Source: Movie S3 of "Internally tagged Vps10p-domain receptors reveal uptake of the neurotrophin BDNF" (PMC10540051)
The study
The authors place a fluorescent tag inside the luminal/extracellular part of each Vps10p-domain receptor, rather than at an end, and test where the tagged receptors go in cells and what they do.

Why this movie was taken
It is part of a set of live confocal recordings, one per receptor, made with an early endosome marker. A COS7 cell is transfected with SorCS1c-α-tdTomato (receptor splice variant, magenta) and GFP-Rab5 (early endosomal protein, green); overlap appears white. After a title card there are four panels: top left GFP-Rab5 alone (grey), top right SorCS1c-α-tdTomato alone (grey), bottom left the merge with a boxed area, bottom right apparently that box enlarged. Scale bar in the merge 10 µm. No clock is printed. Timing is unsure: the caption gives recording at 4.97 frames per second, shown at 2 per second, but the title card says 1 movie second equals 2.485 s.

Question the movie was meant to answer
How are the tagged receptor and GFP-Rab5 distributed relative to each other in a living cell, and how do the labelled structures behave over time?

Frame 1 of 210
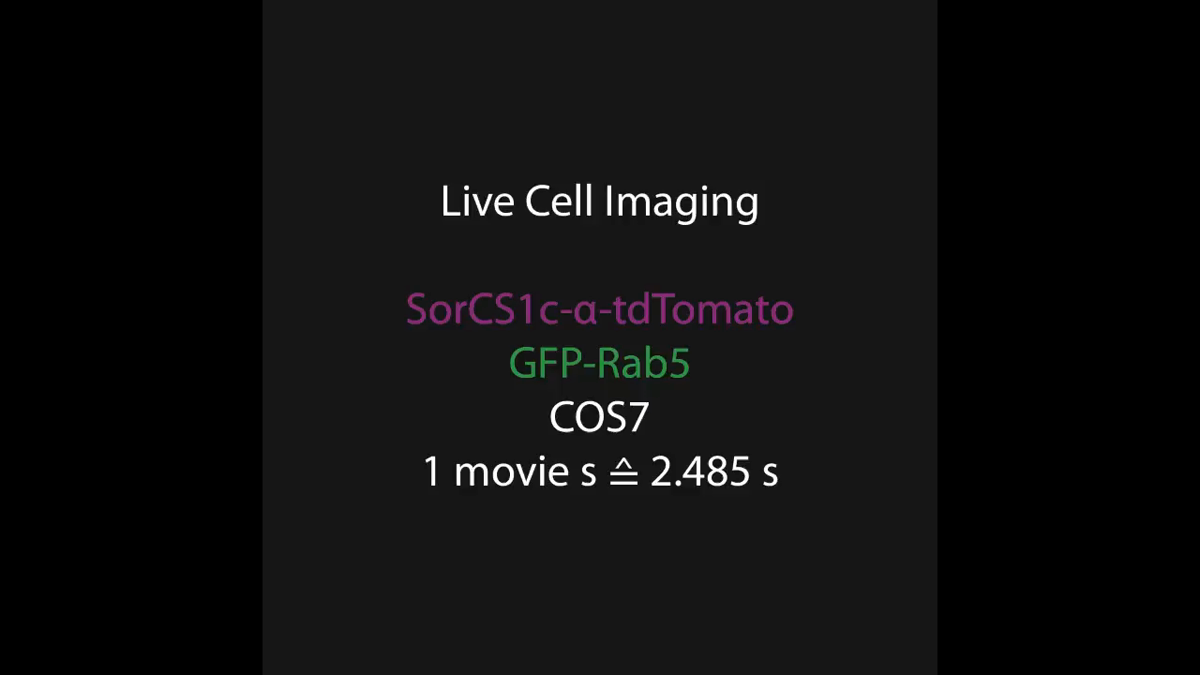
The system is the sorting traffic of a COS7 cell, a flat, fibroblast-like cell whose thin periphery suits tracking of single endosomes. SorCS1c is a type I membrane receptor of the Vps10p-domain family. From other work, it is made in the ER, passes through the Golgi and reaches the surface, where motifs in its cytoplasmic tail recruit AP-2 and allow clathrin-mediated uptake. Rab5 is a small GTPase that, in its GTP-bound form, sits on the cytosolic face of early endosomes and recruits effectors for tethering, fusion and PI3P production. Cargo arriving there is recycled, sent back toward the Golgi or passed on to late endosomes, while motors move the endosomes along microtubules.

The tdTomato lies within the receptor's luminal part, leaving the tail's sorting signals free, so the two labels mark opposite sides of the same membrane. The experiment asks whether tagged SorCS1c enters Rab5 endosomes and whether the two then travel together. Joint movement would be stronger evidence than overlap alone, although overexpressed Rab5 can enlarge early endosomes.

This frame is only the title card naming the two proteins and the cell, so the state of the endosomes and the receptor's distribution cannot yet be judged.

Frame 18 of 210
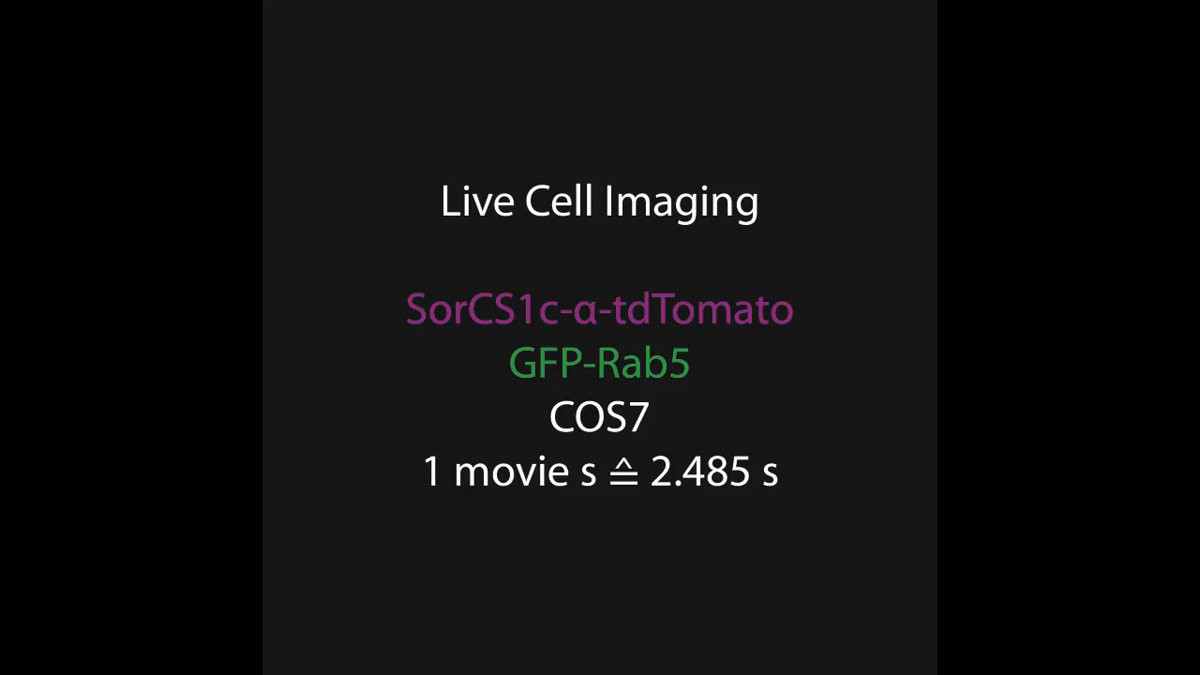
The cell has not appeared yet: the title card is still showing, so this interval reveals nothing about SorCS1c or the Rab5 endosomes, and none of it counts as time in the cell's life.

The timescale on the card does matter for reading what follows. The value 2.485 is exactly 4.97 divided by 2. If the cell really was recorded at 4.97 frames per second and is played at 2, the movie runs 2.485 times slower than life, and one movie second covers about 0.4 s. The card states the reverse. Cards of companion movies are also the caption's rate divided by two, so the card was probably calculated from the same number and is not an independent clock; which statement is wrong cannot be settled here. The two readings differ about sixfold in any endosome's speed. In other work on GFP-Rab5 endosomes in HeLa cells, the longest movements averaged 1 to 2 µm per second, with dynein-driven bursts up to about 8 µm per second (PMC3167862), so the size of clear runs could offer only a rough check.

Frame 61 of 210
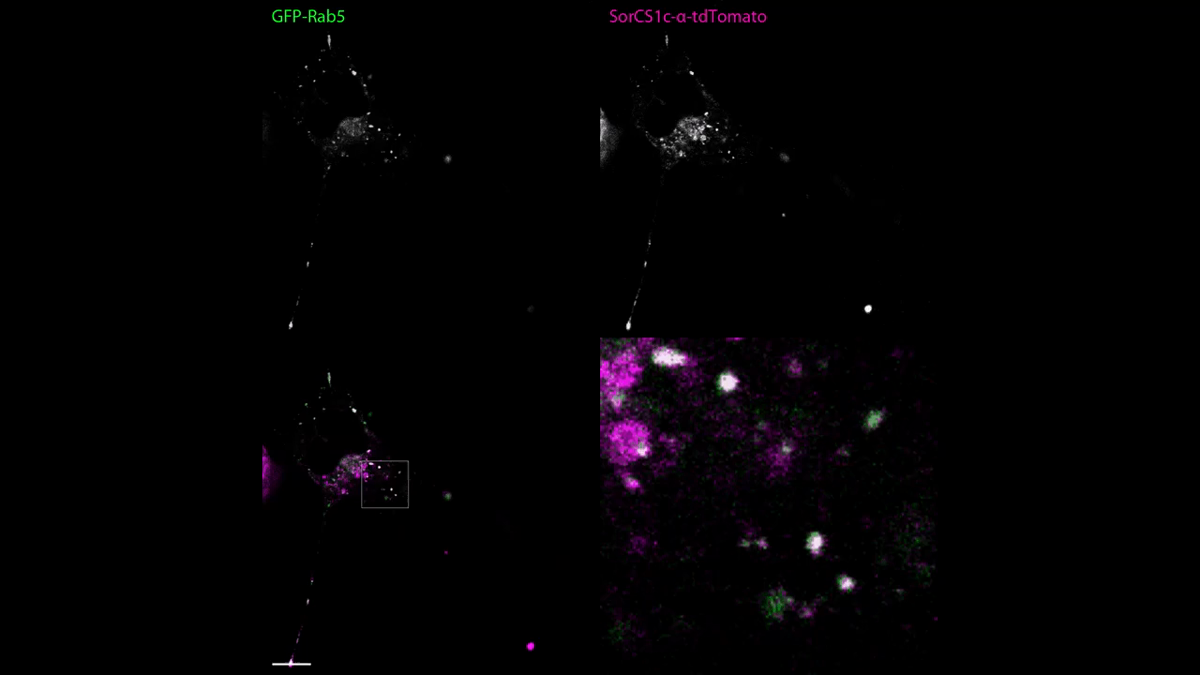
The COS7 cell is now visible, and it holds tagged SorCS1c in at least three kinds of compartment. Many small peripheral endosomes, roughly 0.7 µm across in the enlarged area, carry both the receptor and GFP-Rab5, as expected if SorCS1c reaches early endosomes, most likely by endocytosis. Their modest size argues against gross swelling from Rab5 overexpression. A neighbouring cell rich in receptor gives almost no Rab5 signal, so leakage of tdTomato into the GFP channel does not explain the double label.

Beside the dark, unlabelled nucleus lies a network-like patch about 7 µm wide that carries receptor together with diffuse GFP-Rab5. Its place and texture suggest the Golgi and recycling region, though no marker confirms this. Along its outer side sit receptor-rich bodies of about 2 µm with little Rab5, possibly late endosomes or lysosomes, or stores of new or retrieved receptor. One has a double-labelled spot at its edge, which may be contact or chance overlap. A few small spots are richer in Rab5, so the overlap is partial.

Double-labelled spots also line a thin process over 40 µm long and fill its tip, suggesting endosomes enter it. With one image of the cell, joint movement remains untested.

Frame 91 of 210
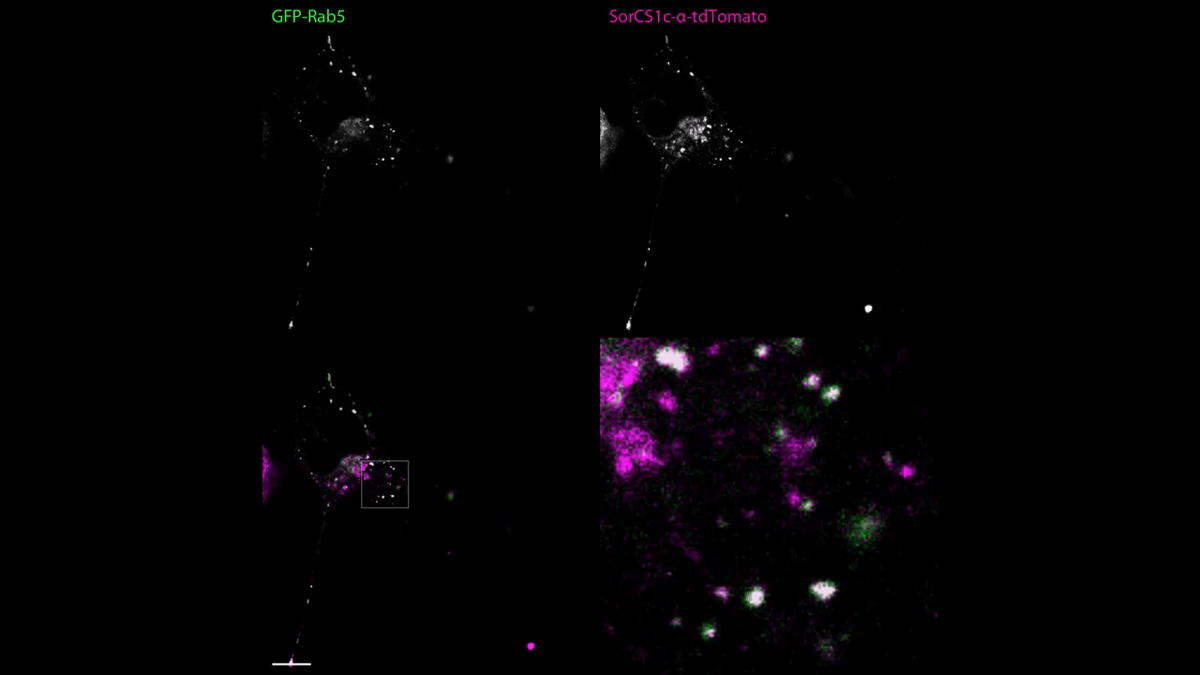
The cell's early endosomes are rearranging while its larger receptor stores stay put. Most small peripheral endosomes that carry SorCS1c and Rab5 have changed position or entered or left the focal plane, and the two labels still coincide in their new arrangement. This supports a shared, mobile compartment, probably moved by microtubule motors, though most small spots change too much between successive recorded images to be followed. The roughly 2 µm receptor-rich bodies beside the nucleus hold their places, and drift of the cell is only about 0.1 µm, so it cannot explain the change.

Beside the juxtanuclear cluster, two bright double-labelled endosomes approach each other, their centres closing from about 2.3 to 1.5 µm, and are then replaced by one broader, two-lobed structure. It holds most of their combined signal in both labels, more than either had alone. This favours docking, possibly the start of homotypic fusion, over one partner simply leaving, although mixing of their contents is not shown.

The double-labelled spot at the edge of one receptor-rich body has gone, so that overlap was brief or chance. A fainter receptor-rich body farther out keeps Rab5 spots at its edge throughout, which may be contact. The thin process keeps its spots and filled tip.

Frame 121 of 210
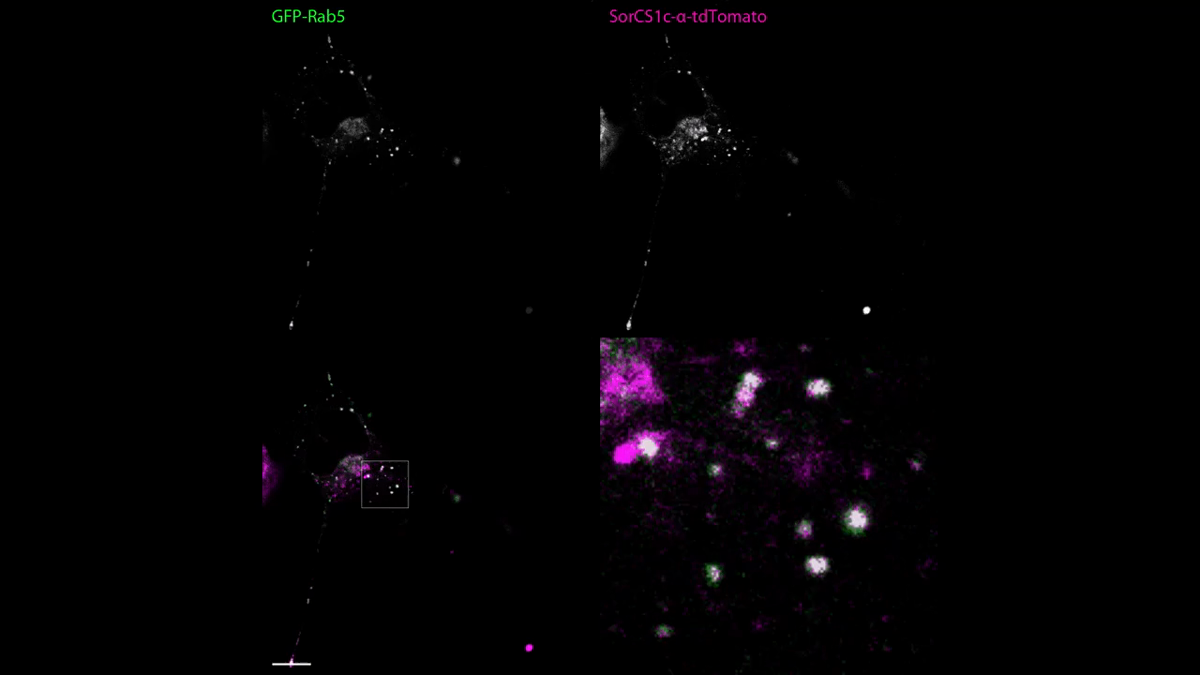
The early endosomes keep changing partners and shape, with SorCS1c and Rab5 still together on most. A nearby pair becomes one two-lobed structure, then a single rounder spot in the same area. The combined signal of the pair is retained in both labels, so loss of one partner from focus is unlikely; docking and homotypic fusion, which Rab5 effectors promote, fit best, though close overlap cannot be excluded.

The two-lobed endosome beside the juxtanuclear cluster stretches to nearly 2 µm. In the next recorded image it, or a very similar endosome, lies about 2.2 µm farther out and in a different orientation, with both labels having moved by the same amount. This fits tension from motors followed by a run along a microtubule, probably by kinesin. Its inner end finishes relatively receptor-rich, possibly a forming sorting tubule or a second vesicle alongside; no separation is seen.

The lower receptor store did not simply hold its place: a diffuse patch gives way to a compact receptor-rich body with a double-labelled endosome beside it, their centres 0.7 to 0.8 µm apart in two successive images. Contact is plausible, but no cargo transfer is shown. The fainter body loses its Rab5 neighbours, weakening the earlier case for contact there.

A blurred, Rab5-rich body becomes a sharp double-labelled spot, probably by entering focus, so some apparent label imbalance may reflect depth.

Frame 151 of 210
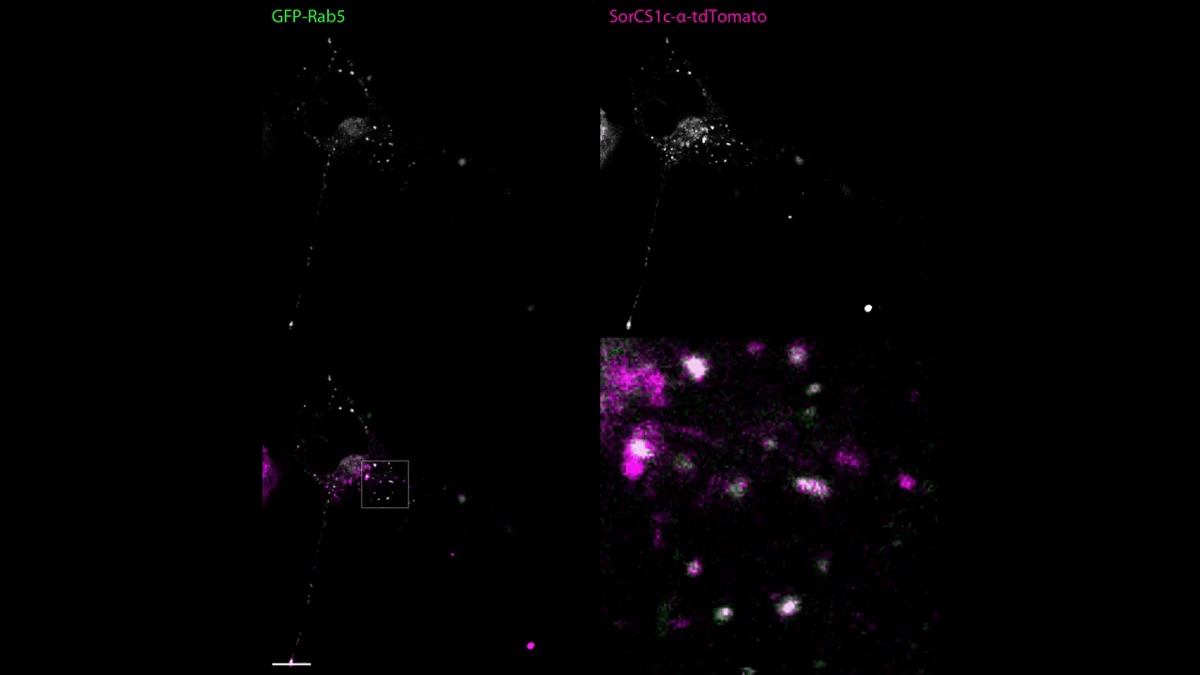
SorCS1c and Rab5 now travel together over micrometres. The bright endosome on the outer side of the group shifts about 2 µm inward in two steps in nearly the same direction, stretching as it goes. The two-lobed endosome shortens and probably becomes the compact spot about 2 µm nearer the cluster, almost all of that shift coming in one step. In both, the receptor and Rab5 signals move by nearly the same distance. A third double-labelled endosome moves about 1.9 µm, mostly sideways rather than toward or away from the cluster, while a small one shifts only about 0.1 µm overall, so cell drift is not responsible. The two inward moves suit dynein, though no motor is labelled.

The receptor-rich body and its double-labelled endosome turn about each other by roughly 50° while staying 0.6 to 0.8 µm apart, which strengthens the case for tethering; both remain distinct, so full fusion has not occurred. The receptor-rich end of the two-lobed endosome is gone, retracted or lost unseen, which weakens the sorting-tubule reading. The endosome formed from the earlier close pair briefly shows a receptor-rich end, but movement between channel exposures could mimic this; it then almost disappears from its place, so it moved or left focus. A few receptor spots farther out still lack Rab5.

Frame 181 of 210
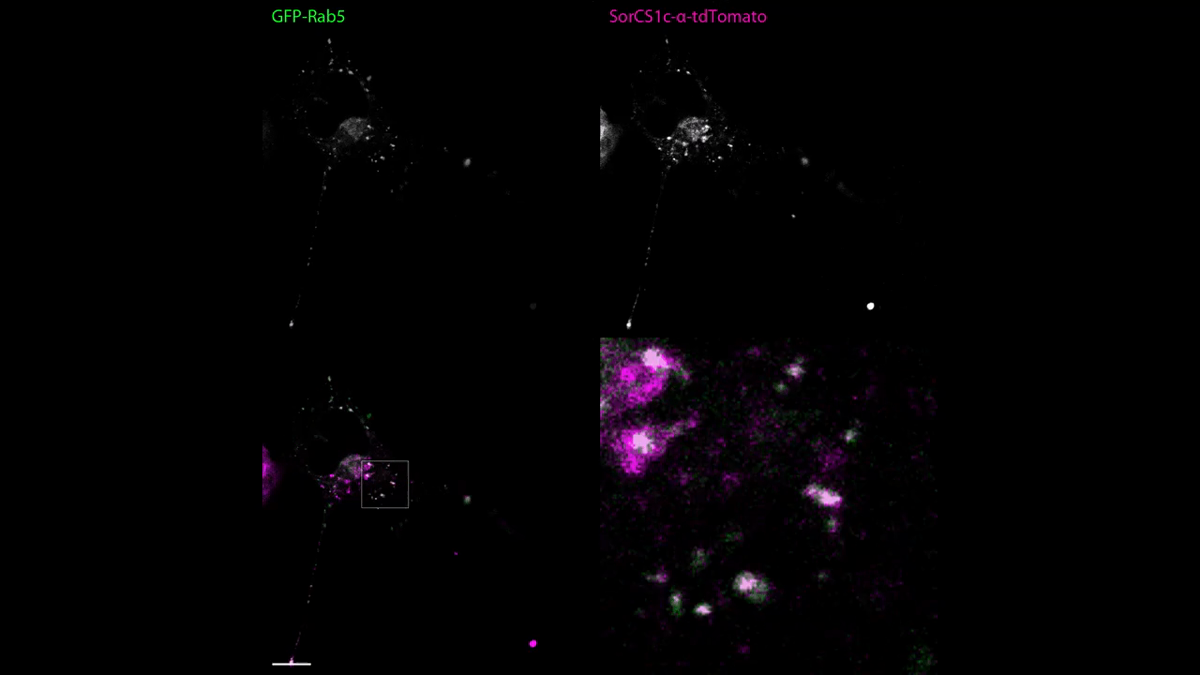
The early endosomes keep SorCS1c and Rab5 together while one of them joins the receptor-rich cluster near the nucleus. The bright endosome beside the juxtanuclear cluster shifts about 1.6 µm inward, then stays against the cluster's edge with both labels. A dynein-driven run ending in capture or tethering would fit, though cargo delivery is not shown. The elongated endosome does not continue its earlier inward movement: it shifts about 1 µm outward and partly returns, perhaps because opposing motors compete.

Over the same images a double-labelled endosome in the lower group moves about 1.6 µm inward in two similar steps, both labels together, so neighbouring endosomes move in opposite directions. It gains a Rab5-richer lobe that persists as its orientation changes. This is probably a docked partner, or one endosome with receptor concentrated in part of it.

In the tethered pair, the two bodies are still side by side at first; then the receptor-rich one looks less compact and receptor signal spreads around the double-labelled endosome. Merging is possible, as is a focus shift. A faint strand there becomes a clearer, roughly 2 µm extension, reviving the sorting-tubule idea at this site, but nothing detaches.

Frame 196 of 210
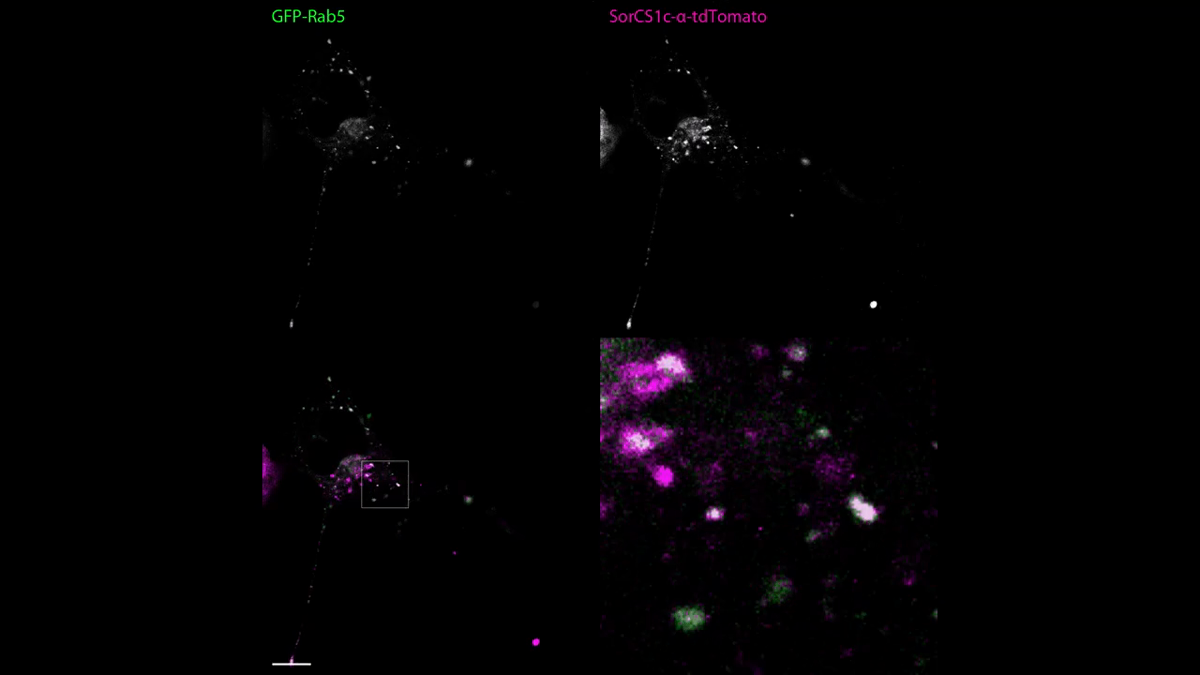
The early endosomes continue to carry SorCS1c and Rab5 together, while the evidence for cargo transfer or tubule budding near the cell centre weakens. Beside the tethered pair's double-labelled endosome, a compact receptor-rich body is again distinct, now about 1.6 µm away instead of under 1 µm. If it is the original partner, the contact has loosened or broken without full merging; a different body entering focus would look similar. The adjoining extension shortens to about 1 µm, with no clearly detached carrier, so retraction or tilting out of focus is as likely as sorting.

The bright elongated endosome probably moves another 1.5 µm outward, both labels intact, while the faint receptor-rich body near it barely shifts. This suits kinesin-driven transport. The juxtanuclear endosome stays at the cluster's edge, supporting capture there. Most of the lower group has dispersed or left focus, leaving diffuse, Rab5-richer structures; depth could explain their weaker receptor signal, so receptor loss cannot be inferred.

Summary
SorCS1c is a sorting receptor that can enter cells by clathrin-mediated uptake. Rab5 marks the early endosomes where incoming cargo is sorted, and motors move these along microtubules. Times are frame numbers, because the card and caption disagree about sixfold. The cell is absent at frame 18 and visible at 61. The record holds only ten successive images, at frames 61, 76, 91 and so on to 196, each held for 15 frames.

Small peripheral endosomes carry both proteins. A network-like juxtanuclear patch carries receptor with diffuse Rab5, and receptor-rich, Rab5-poor bodies lie along its outer side. Between 61 and 106 two pairs of endosomes approach and become single structures that keep most or all of the combined signal, favouring docking or fusion. One of these, beside the patch, probably moves 2.2 µm outward by 121, returns inward by 151 and stays at the cluster's edge from 166 to 196. A second endosome moves about 2 µm inward from 121 to 151 and is back outward by 196. A third is followed from 106 to 181. A receptor-rich body and a double-labelled endosome stay together from 106 to 166 and lie apart by 196. Cargo transfer and tubule budding remain unproven.

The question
The movie largely answers it for the periphery. In the enlarged area away from the cluster, 61 of 62 Rab5 spots carry receptor, against about four in ten when compared with receptor in a different image, so chance overlap is not the cause. About a fifth of receptor spots there lack Rab5, as do the large receptor-rich bodies. Overlap is therefore extensive for Rab5 endosomes and partial for the receptor. A receptor-rich neighbouring cell has almost no Rab5 signal, and in a companion movie SorCS1b spreads over the cell and leaves many Rab5 spots unlabelled, so channel leakage is an unlikely explanation.

Behaviour supports shared transport: in followed endosomes both labels move by nearly the same distance, with centres usually within 0.05 µm, through inward, outward and sideways steps of 0.4 to 2.3 µm, while the cell drifts under 0.5 µm. Identities are probable rather than certain, and focus changes can mimic loss and label imbalance. Steps of 1.5 to 2.3 µm between images would need about 7 to 11 µm per second at the caption's rate, at or beyond the bursts reported for Rab5 endosomes (PMC3167862), but about 1.2 to 1.8 by the card. This favours a slower clock, though exact speeds cannot be stated. Rab5 overexpression also limits the conclusions.

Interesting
1. A double-labelled endosome and a compact receptor-rich body stay within 1 µm from frames 106 to 166, turn about each other, and lie about 1.5 µm apart by 196. This could be transient tethering or brief contact during receptor exchange. Confidence is moderate for proximity, low for transfer. Volumetric imaging with Rab7, LAMP1 and Golgi markers, plus photoactivatable SorCS1c, would identify the body and test transfer.

2. The long thin process holds double-labelled spots and a tip that stays bright from 61 to 196. Its main outer spots barely move while endosomes in the cell body shift by micrometres, so they may be trapped as a retraction fibre forms, or be paused cargo. The persistence is clear; its cause is not. Microtubule labelling, photobleaching of the tip and nocodazole would help.

3. A double-labelled body beyond the bright cell area moves outward in uneven steps, about 5 µm by 196. It may be an endosome in an unseen lamella, or released material. Confidence is high for displacement, low for identity. A membrane dye and fluid-phase dextran would distinguish these.

